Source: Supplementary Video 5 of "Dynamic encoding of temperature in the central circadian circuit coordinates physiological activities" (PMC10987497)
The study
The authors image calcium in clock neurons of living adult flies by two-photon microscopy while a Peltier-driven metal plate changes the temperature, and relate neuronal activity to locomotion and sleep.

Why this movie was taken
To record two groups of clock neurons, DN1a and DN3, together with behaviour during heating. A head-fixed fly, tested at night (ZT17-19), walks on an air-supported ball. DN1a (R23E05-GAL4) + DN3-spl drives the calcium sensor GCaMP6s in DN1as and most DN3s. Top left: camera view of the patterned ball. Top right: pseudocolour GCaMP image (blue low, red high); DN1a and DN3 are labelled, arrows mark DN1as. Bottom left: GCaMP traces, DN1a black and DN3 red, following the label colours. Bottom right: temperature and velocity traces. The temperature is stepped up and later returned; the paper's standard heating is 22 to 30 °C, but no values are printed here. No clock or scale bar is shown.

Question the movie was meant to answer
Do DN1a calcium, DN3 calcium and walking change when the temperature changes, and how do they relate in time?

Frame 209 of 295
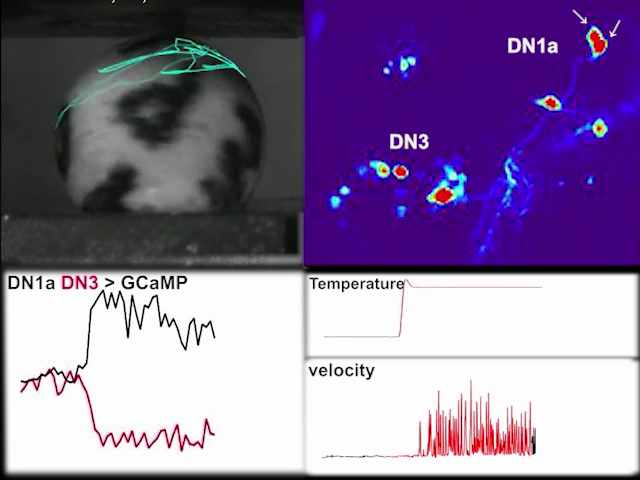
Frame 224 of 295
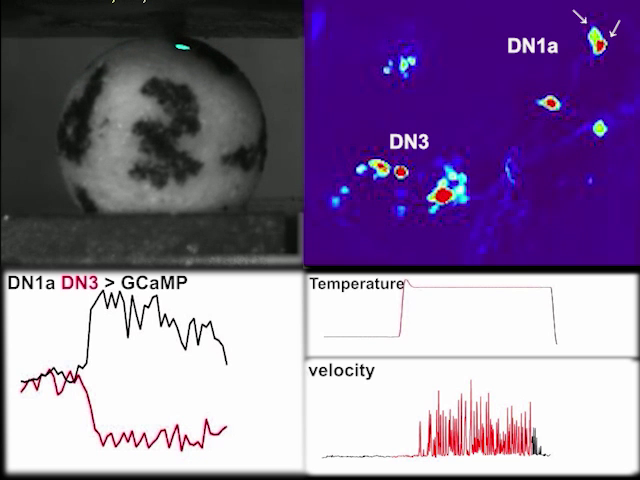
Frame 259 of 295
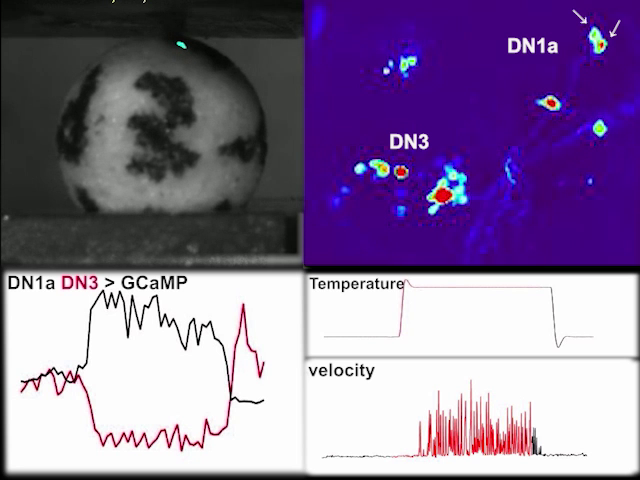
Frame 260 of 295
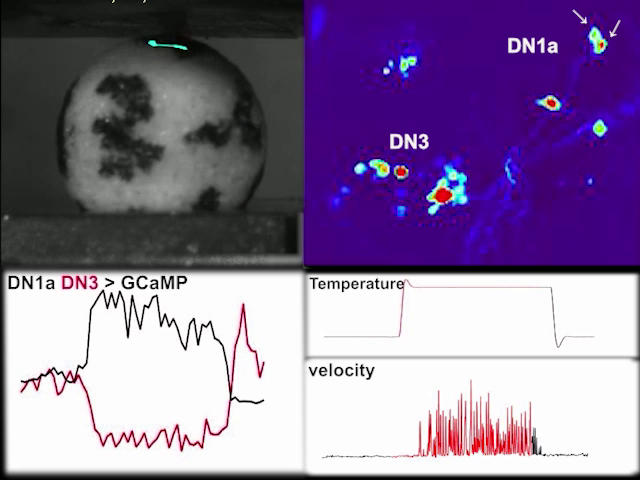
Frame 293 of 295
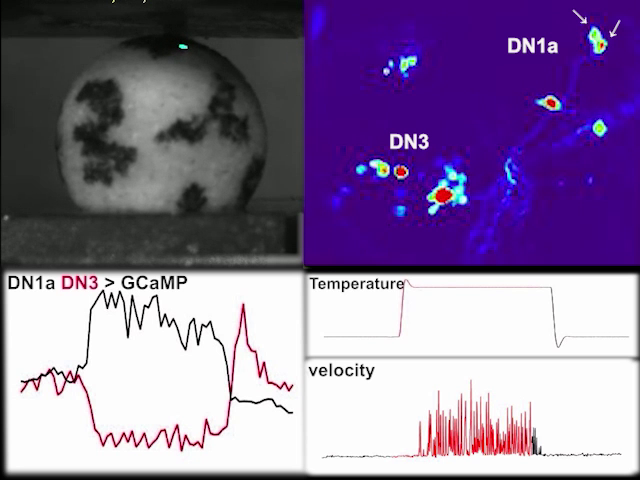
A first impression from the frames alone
DN3 suppression lasts through warmth, but the rebound on return to the starting temperature is a large transient. Seen: DN3 calcium stays low through the whole warm plateau, then on cooling overshoots baseline by more than it had been suppressed. It peaks near frame 238, after the temperature undershoot, and decays to about baseline while temperature is steady. DN1as stay low throughout the decay. Inference: DN3s may report absolute warmth while hot but cooling rate on return, or show post-inhibitory rebound added to a cold-driven input. Continued DN1a quiet cannot explain the decay, so another input or adaptation must shape it.

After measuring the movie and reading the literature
DN3 calcium surge on cooling, unevenly shared
In one fly, when warmth ended, the averaged calcium of the DN3 clock neurons briefly shot past its starting level, but in the image only 4 of 9 measured DN3 spots went above baseline and only 2 of 9 by more than half, so this one recording does not show that DN3s as a group rebound.

Untested first: nothing here separates cooling, undershoot and release from inhibition, and there is one fly with one cooling event. No structural channel checks focus.

DN3 clock neurons promote night sleep and are inhibited by warmth through DN1a neurons. The first reader saw DN3 calcium stay low in warmth, then overshoot on cooling. The drawn curve does this: 58 px down in warmth, 70 px up at the peak drawn at frame 238, after a temperature fall that began at 218-219. The surge decays while drawn DN1a is at or below baseline. The image disagrees on DN1a timing: its pixels are still 19% above baseline at frames 233-249.

I inverted the pseudocolour and followed nine DN3 spots. Four of nine exceed baseline, two by more than half; the largest nearly triples and then decays. Five never exceed baseline, and the whole DN3 area rises 3%. Dimming in warmth does not predict overshoot (rho -0.08), a weak test that does not exclude rebound.

Several measurements weaken my few-cell reading. Overshoot follows each spot's final level (rho 0.97), so lasting tissue shift or focus change helps set the ranking. Cells move by about 2-6 px and do not return; one spot stays about half as bright; similarity to baseline falls. One reference group follows the DN3 pattern, so it is no inert control. No spot shows the curve's sharp heat drop. In Fig. 7c all four listed DN3 rows rise on cooling to some degree, though one dominates and one flashes for a single sample. That dominant row was suppressed in warmth, whereas my brightest spot barely dimmed. Against a pure movement artefact, that spot largely reverses while the displacement persists.

The paper already plots this surge in Fig. 7c; the text I read does not discuss it. Three other DN3 heating averages (n=16, 12, 8) return to about baseline without a large decaying surge, with at most a small rise. Those used different driver conditions. The curve looks like the mean of the four cells in the heat map, despite the caption's n=9, but that is an eye estimate. Fig. 1f-h, which includes some DN3s, was not opened.

So the observation is confirmed in the trace. An uneven cooling transient in some DN3 spots is most likely (about 50%), with movement (25%) and rebound (20%) alive. A general DN3 switch from warmth to cooling-rate signalling is not supported. Transients to rapid temperature change are known in other thermosensory neurons (PMC10624821). The test is per-cell DN3 recording with a red channel across flies, cooling with and without prior heating and with DN1a silenced.

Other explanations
1. Tissue movement or focus change (about 25%). For: local shifts of about 2-6 px that do not return (left cell y 171 to 165; pair-left 169 to 165.5; ref2 123.6 to 125.7); lower cell stays at about half; arbor -48% and ref1 -12% after cooling; correlation with baseline 0.99 to 0.93; the 0.97 end-level correlation. Against: the main spot largely reverses (+196% to +14%) without the displacement reversing; ref1 and ref2 show no matching rise. Limit: ref3 dims 26% in warmth and recovers on cooling like DN3, so it is not an inert control. Methods state motion correction.
2. Post-inhibitory rebound (about 20%). For: follows warm suppression in the trace; two suppressed heat-map rows overshoot strongly; trace DN1a is low during decay. Against: dimming does not predict overshoot (rho -0.08, p=0.83, 9 ROIs, an underpowered test biased by saturation and drift); displayed DN1a is still +19% at the DN3 peak; release from DN1a activation in Fig. 4f (n=8) gives no big overshoot. Not excluded.
3. Uniform DN3 population response to cooling rate, or a direct temperature effect on GCaMP (about 5% together): 5 of 9 ROIs do not overshoot, and Figs. 6b, 6d lack the surge.
Because displayed DN1a is not yet at baseline at the peak, the claim that another input must shape the decay is reasonable but untested.

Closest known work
Nearest: PMC10987497 (source, opened): the same trace and surge are plotted in Fig. 7c. What is left is only that the surge is uncommented, uneven across image spots and weak or absent in larger DN3 averages. PMC10624821 (opened, passages): second-order thermosensory and lateral horn neurons fire transients to the rate of heating or cooling; same kind of signal, different neurons, no DN3 in passages read. PMC12361518 (opened, passages): notes DN1p and DN3 inhibition by warmth; no rebound found. PMC11698076 (abstract only): DN3s comprise 12 transcriptomic clusters. PMC11611155 (abstract only): temperature input to LPNs.

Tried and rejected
Rebound scaling across 9 ROIs: rho -0.08, p=0.83; underpowered, so it withholds support rather than refutes. End level against overshoot: 0.97, which counts against reading ROI sizes as pure calcium. Step test: DN1a heating step found; DN3 heating step absent in all nine ROIs. Global phase correlation gave at most 0.1 px, but local centroids and image correlation showed movement it missed. Reverse step in Video 4: slight opposite overshoot. Early black-trace digitisation caught panel edges or the red line; the DN1a baseline is read from the picture. Heat-map averaging was by eye; figure pixels were not available to scripts.

